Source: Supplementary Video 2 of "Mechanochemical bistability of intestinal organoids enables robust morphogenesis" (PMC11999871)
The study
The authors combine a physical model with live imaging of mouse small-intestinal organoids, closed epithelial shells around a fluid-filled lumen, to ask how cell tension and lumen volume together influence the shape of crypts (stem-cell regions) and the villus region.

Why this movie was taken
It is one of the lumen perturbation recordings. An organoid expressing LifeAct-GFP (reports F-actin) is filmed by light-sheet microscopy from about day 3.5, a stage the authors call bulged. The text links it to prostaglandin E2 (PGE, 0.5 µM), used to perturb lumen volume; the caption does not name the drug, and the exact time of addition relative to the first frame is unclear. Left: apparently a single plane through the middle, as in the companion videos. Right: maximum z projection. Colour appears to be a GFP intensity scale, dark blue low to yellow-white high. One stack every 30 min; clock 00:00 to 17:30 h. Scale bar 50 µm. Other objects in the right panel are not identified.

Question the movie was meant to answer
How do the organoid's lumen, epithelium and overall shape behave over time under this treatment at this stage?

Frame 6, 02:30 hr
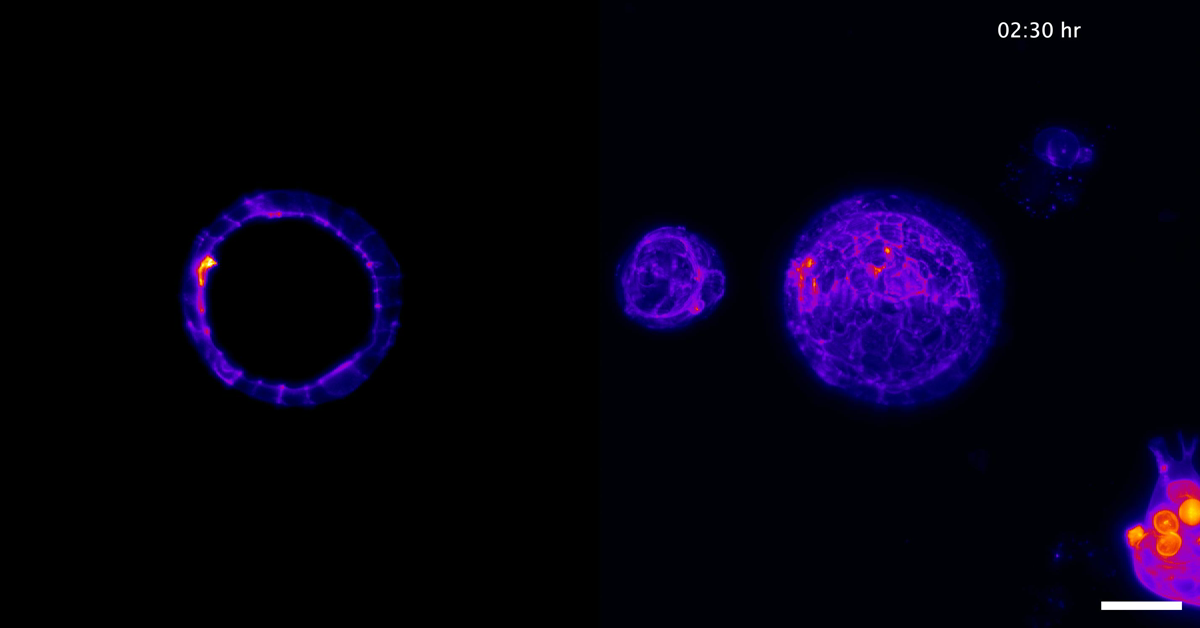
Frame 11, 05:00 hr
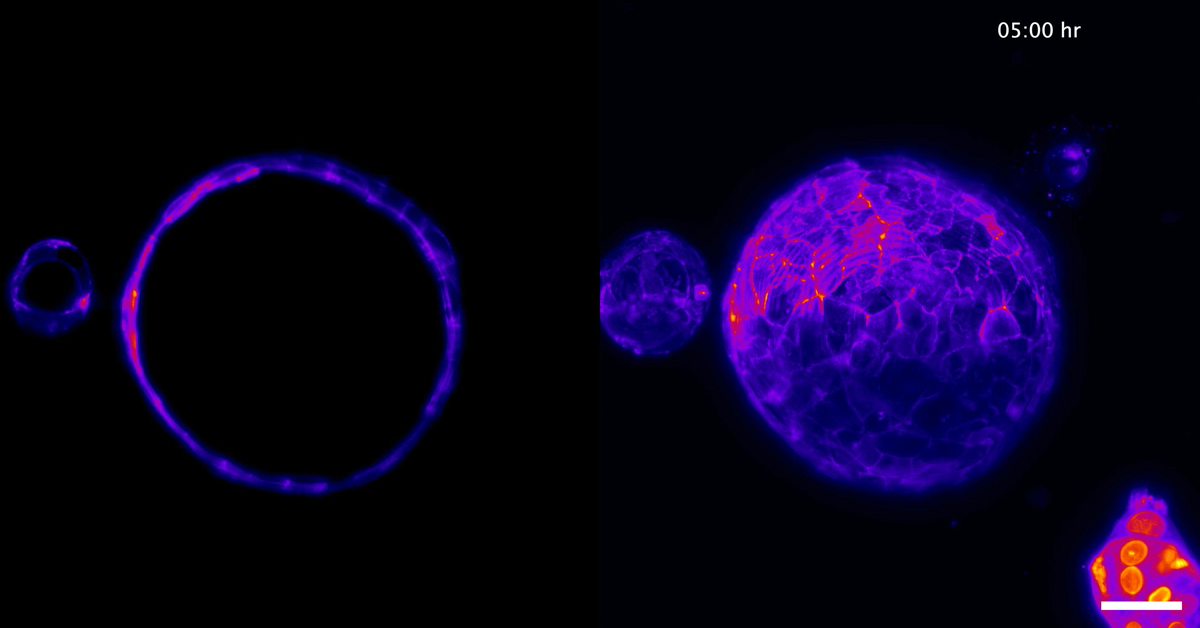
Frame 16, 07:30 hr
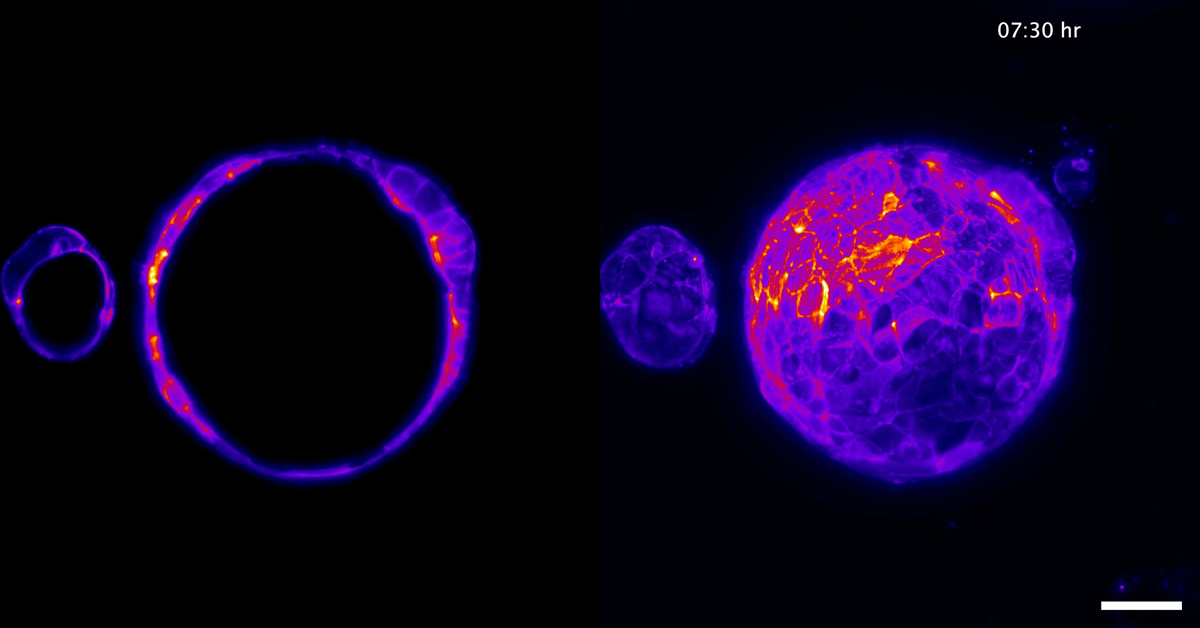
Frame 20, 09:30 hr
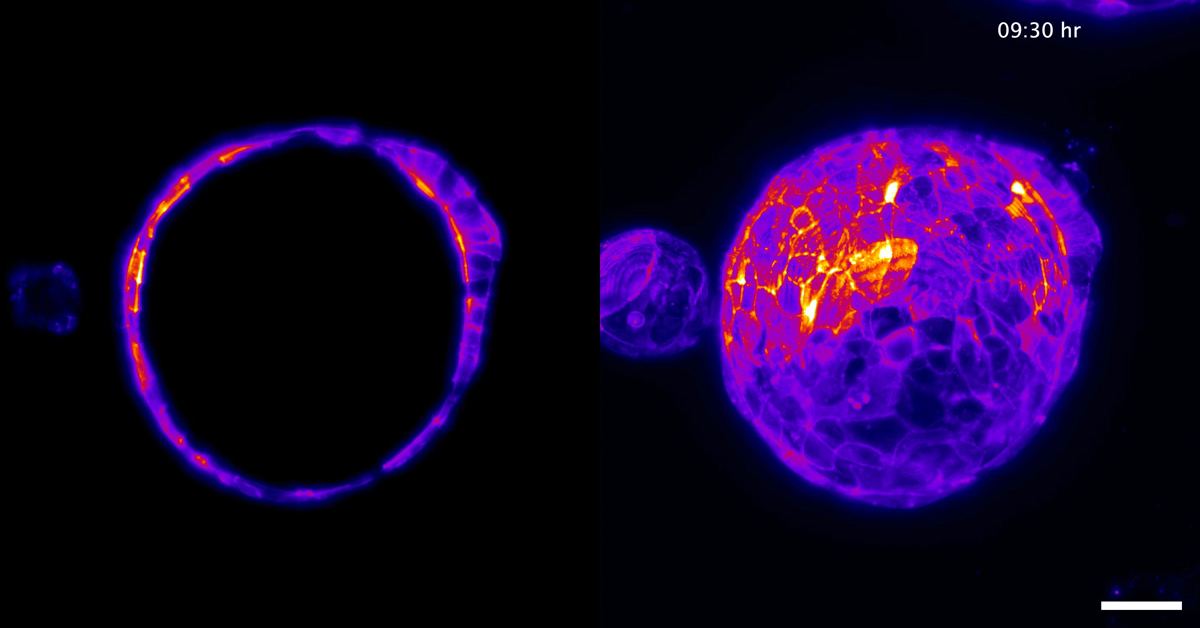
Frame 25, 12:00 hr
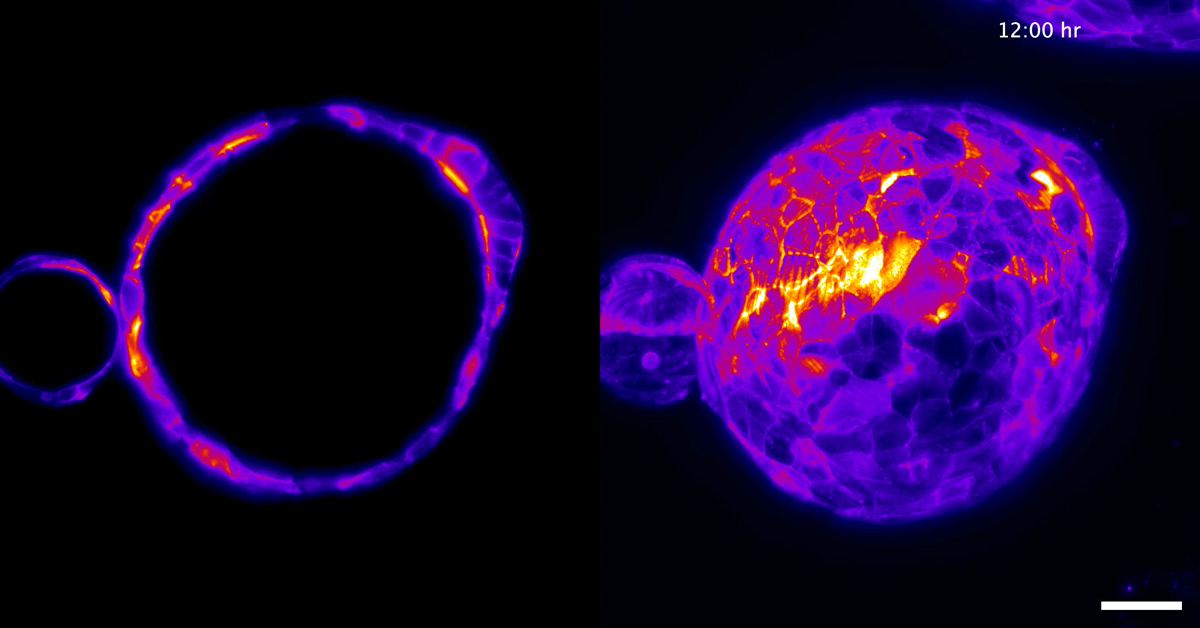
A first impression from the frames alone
The site of an actin punctum left by the first collapse becomes the brightest LifeAct domain hours later. Seen: at 02:30 a few intense F-actin spots appear on the upper face. One stays as a compact point at 03:00, 03:30 and 04:00. From 04:30 the cells around that approximate position brighten, and the same area holds the brightest patch through about 12:30. Inference: the punctum may be a closure scar or high-tension vertex, and the cells around it may keep reinforcing their cortex long after sealing, a form of mechanical memory of a rupture. The notes treat the clump and the later bright patch as separate events. Surface continuity was judged only by position between 30 min frames, and the flank was already somewhat actin-rich at 00:00.

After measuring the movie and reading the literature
Actin spot after collapse was already there
In one swelling mouse gut organoid, the actin spot seen after a sudden shrinkage appears to lie on a junction between cells that was already bright 30 to 90 minutes before, so it need not be a scar of a rupture, and its link to the later bright patch is clear for only about four hours.

The tests that would decide this claim, tracking cells in raw stacks and repeats in other collapsing organoids, cannot be run here. Everything below concerns one focus in one organoid, and 0 of 3 other movies show the same sequence.

An organoid thought to be treated with PGE shrinks between 02:00 and 02:30, radius 129 to 108 px, and then swells again. The first reader proposed that a bright actin point left behind was a closure scar whose neighbours later became the brightest cells.

The point is real: 3.5-4.9 times brighter than its surroundings in frames 6-9. But a bright streak is present at what appears to be the same junction in frames 3, 4 and 5, before the collapse, growing from 56 to 87 in intensity. The small pentagonal and striped cells above it identify the place on both sides of the shrinkage. Automatic tracking did not bridge this step, so the match is by eye. The focus doubles at the collapse; compaction accounts for about 1.5-fold, so some recruitment is likely.

The later link is good for about four hours and weak after that. At frame 14 the tracked point is first of 25 frame-7 maxima, by 97.9 against 97.8 percentile, and the cell on its left is bright. By frame 20 it is about 13th of 25. By eye a bright vertex still runs along the patch to 12:00, which the flow does not confirm. The brightest region lies in this general area in 12 of 20 frames from 6 to 25 and on the left flank in the other 8.

Total signal meanwhile rises about 12-fold, and strong patches also form at the upper centre and right rim, though these were not traced back. A horizontal brightness step in two organoids hints at uneven imaging, with mixed support. Against my reading, the broad pattern resembles the later one only from frame 6 on.

Tearing does occur in this system. Video 4 shows a hole followed by a bright myosin clump, reproduced without comment in Extended Data Fig. 1F. No hole is seen in the present movie. The source passages and figures I opened do not describe these spots or lasting domains; Extended Data Fig. 2 was not opened.

I conclude that the scar reading is not supported. A pre-existing actin-rich junction beside a cell that later brightens is the simplest account (about 0.55), with coincidence in a brightening territory a serious rival (0.25). Cause, tension and leakage are untested.

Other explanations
1. Rupture and closure scar with lasting memory (first reader): about 0.1. For: Video 4 shows a hole and then a bright Myh9 clump; the focus sharpens at the collapse; the broad pattern appears only from frame 6. Against: no hole is visible in this movie; a streak precedes the collapse; at least two other foci exist in frame 6 (left flank peak 152, second focus 129) and were not followed.
2. The bright junction was the site that leaked and was then reinforced: about 0.1. For: bright before, doubled after. Against: no leak seen at 30 min sampling; no test possible here.
3. Coincidence inside a generally brightening upper-left territory, with a possible imaging contribution: about 0.25. For: 12-fold global rise, left flank leading in 8 of 20 frames, punctum only about 13th of 25 by frame 20. Against: 1st of 25 at frame 14 by a hair, and direct adjacency by eye.
4. Noise, saturation or splicing: under 0.02; the punctum persists over frames 6-9 and is below saturation.

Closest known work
Nearest paper opened: PMC11999871 (source). Same organoids and drug; shows inflation, myosin relocation within 15-30 min and an uncommented tear. What is left: one tracked bright junction before and after a deflation and its bright neighbour, which the passages read do not describe.
No other paper was opened; abstracts only: PMC11925399 (Hydra: repeated stretching and rupture at pre-existing actin defects; similar idea of a pre-marked site, different tissue, and no rupture seen here). PMC4309897 (actomyosin cables close epithelial gaps; no gap seen here). PMC5735930 (Clytia purse-string wound healing; same caveat). PMC10690596 (cells in pressurised domes are stiffer and more tense; no junction tracking). The Rho-flare junction repair work was a lead from memory; a check did not return it, so it is unchecked.

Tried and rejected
Early-to-late map correlation: low before the collapse and rising from frame 6; not accepted as proof of a collapse-made pattern because wall thickness and circle fit change at the same step, but it counts against full prefiguring of the domain. Backward flow across the collapse failed. First seam search found organoid edges; the narrower one gave mixed support. Circle fits for frames 3-4 in a check were wrong and replaced in a check. Count of compact foci is 0, 2, 0, 3, 2 in frames 1-5, 3, 2, 2, 3 in frames 6-9 and 10-17 in frames 14-19: no jump at the collapse, a rise hours later. Forward-backward flow error (0.004 R) is a weak check because the flow is nearly stationary.

